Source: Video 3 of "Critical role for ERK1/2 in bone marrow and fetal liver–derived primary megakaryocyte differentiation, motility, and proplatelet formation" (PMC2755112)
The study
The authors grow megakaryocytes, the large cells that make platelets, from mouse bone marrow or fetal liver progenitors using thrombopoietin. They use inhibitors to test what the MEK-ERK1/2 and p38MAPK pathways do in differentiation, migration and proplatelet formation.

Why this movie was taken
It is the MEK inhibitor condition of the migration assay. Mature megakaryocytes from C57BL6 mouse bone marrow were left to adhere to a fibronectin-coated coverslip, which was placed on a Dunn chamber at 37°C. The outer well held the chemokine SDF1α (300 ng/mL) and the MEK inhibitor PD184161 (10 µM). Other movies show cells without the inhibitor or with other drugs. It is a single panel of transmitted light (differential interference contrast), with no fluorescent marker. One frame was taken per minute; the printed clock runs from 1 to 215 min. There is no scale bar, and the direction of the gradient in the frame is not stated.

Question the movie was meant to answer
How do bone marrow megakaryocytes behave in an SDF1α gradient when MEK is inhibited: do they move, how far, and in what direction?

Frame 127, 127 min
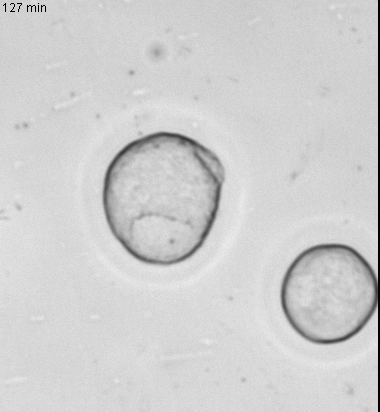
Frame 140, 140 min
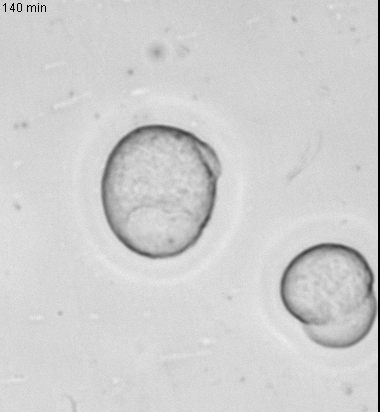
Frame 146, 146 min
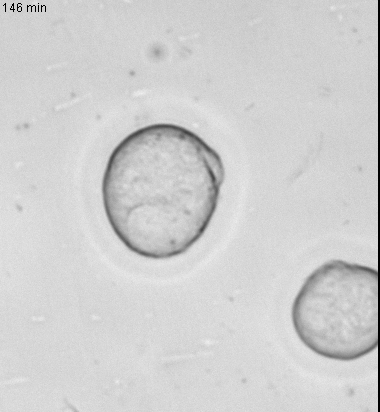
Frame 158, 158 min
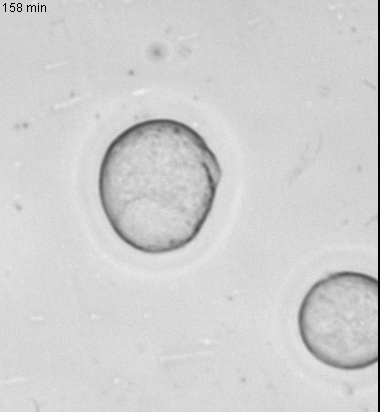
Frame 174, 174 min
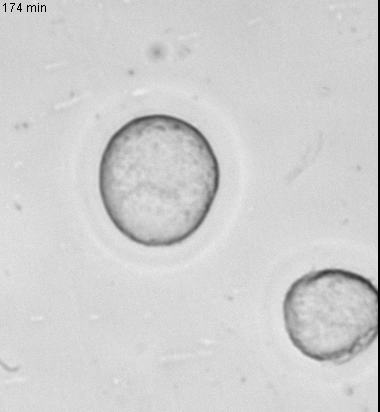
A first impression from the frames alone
A megakaryocyte moves its whole body into one giant bleb and so reverses course. In the frames the margin is intact at 135-136 min. A bulge about three-quarters of the cell's width is present at 140 min, its neck opens by 141-142 min, and granular cytoplasm fills it instead of the bleb retracting. The opposite margin wrinkles (146-147 min), and the cell then rounds up displaced. Bleb-led movement is known in confined or weakly adherent cells of other types. The background describes only migration and proplatelets, so a stepwise bleb-led shift in a megakaryocyte on open fibronectin under MEK inhibitor is unexpected. Melanoma leader blebs were reported to need MEK-ERK (PMC4522647), so either this cell does not need ERK for blebs or inhibition was incomplete. That actomyosin pressure is the cause is inference.

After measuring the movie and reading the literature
Megakaryocyte steps backward behind one large bleb
One platelet-making cell, treated with a drug that blocks the ERK pathway, swelled out a smooth bubble of membrane about two-thirds of its own width, and its contents and then its rear followed, carrying it back about a third of its diameter; whether the bubble drove the move is untested, and an untreated cell in the same paper bulges at its rear while moving the other way.

What cannot be tested comes first: there is no control movie, myosin or actin probe, viability dye, flow tracer or ERK readout. The claim rests on one event in one of two cells.

The event itself is real. The smaller megakaryocyte has an intact rim until 136 min; then its lower margin thins and a smooth, pale cap swells out by 138-140. The former cortex stays as a dark arc across the base, breaks up at 140-141, and granular cytoplasm enters. The rim gains 13 px while the opposite rim barely moves; that rim then comes in, wrinkled, at 141-150. Mid-cell granules have moved about 8 px toward the bleb by 140 min when the rear rim has moved 3 px. This is the classical look of a bleb, not a ruffle or focus change. Jitter is at most 2.2 px, with no splice, and the large cell continues smoothly upward, which argues against flow.

The step is 37 px in 20 minutes, against at most 17 px in any earlier 20 minutes for this cell and 15 px for the large cell: roughly 6.6 um, a third of a diameter. It reverses the earlier motion and points down the gradient drawn in Fig. 4. "Its whole body into one bleb" is too strong: the bulge supplies about 13 px, and the rest is gliding after it has merged, partly out of view.

Did the bleb lead? It came first, on the correct side. But partial detachment or a general contraction fits nearly as well: the cell moved up and rounded just before. Only one of three bulging episodes in the movie was followed by a step into the bulge; at 173-178 min the same cell's contents move upward, away from its lower bulge, and the large cell's shoulder cap simply disappears. At 169-170 min the rim crumples, and later the cell sheds particles, so an ailing cell is possible.

The ERK reading is not supported. Stills of one untreated marrow cell show a granule-filled bulge at its rear while it climbs the gradient. The melanoma requirement concerns persistent leader blebs under confinement.

The passages read mention no blebs, though the paper reports frequent turns. Cytoplasm transfer into blebs, even on flat surfaces, is established in other cells, and whether blebs drive motion is a stated open question. What is left as new is the cell type, from one event; search coverage was limited.

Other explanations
1) Contraction or partial detachment with recoil; bleb is a by-product. For: the cell moved up and rounded at about 125-134 min, rim contrast changed, most of the shift follows the bleb, bulge and direction are uncoupled in 2 of 3 episodes. Against: bleb comes first and on the correct side. Inferred. About 0.35.
2) Early sign of injury or death. For: abrupt spiky crumpling between 169 and 170 min, particle shedding about 188-215. Against: 30 min as a smooth, moving cell in between; no lysis by 215. No dye. About 0.15.
3) Pushed by flow or neighbour. Against: no contact; large cell and background unaffected. No tracer. About 0.03.
4) Focus, splice or edge artefact. Against: no splice; internal arc and granule motion. About 0.02.
The first reader's ERK inference (not a rival for the event itself): a MEK-inhibitor-specific bleb is argued against by 1 untreated cell with a large bulge in stills; ERK-independence is untested.

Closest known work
Nearest: PMC3989058 (opened), bleb migration review: transfer of cytoplasm into a bleb as body translocation, possible on 2D with enough adhesion and seen in amoebae; more blebbing goes with less directional persistence; whether blebs drive motion or are a side effect is open. Left as new: only the cell type and one event.
PMC2755112 (source, opened): same movie, no mention of blebs in passages read.
PMC9337749 (passages opened): contractility and low adhesion favour blebs; cites Wang 2008 on megakaryocyte membrane skeleton (PMC2176194, not openable; title only).
PMC4522647 (opened): confined, non-adherent B-Raf V600E melanoma needs MEK/ERK for large leader blebs; different system, no contradiction.
PMC6211653 (passage opened): large megakaryocyte protrusions into sinusoids by membrane fusion; not a bleb step.
PMC6391022 (abstract only): cytoplasmic inflow during bleb growth in germ cells.
Nine searches gave no direct report of bleb-led stepping in megakaryocytes; openly licensed titles and abstracts only.

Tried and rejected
Rejected: stage shift, splice, duplicate frames; flow or contact push, with the large cell as in-field control; boundary-only change; inhibitor-specific bleb; contradiction with melanoma ERK result. Opening the control movie failed. Not used: invalid circle fit at frame 1; spurious values at bleb angles cut by the frame edge; low-correlation texture matches at 169-170 min and the jump in the bottom-rim reading between 178 and 179, where the detector follows the inner cortex.

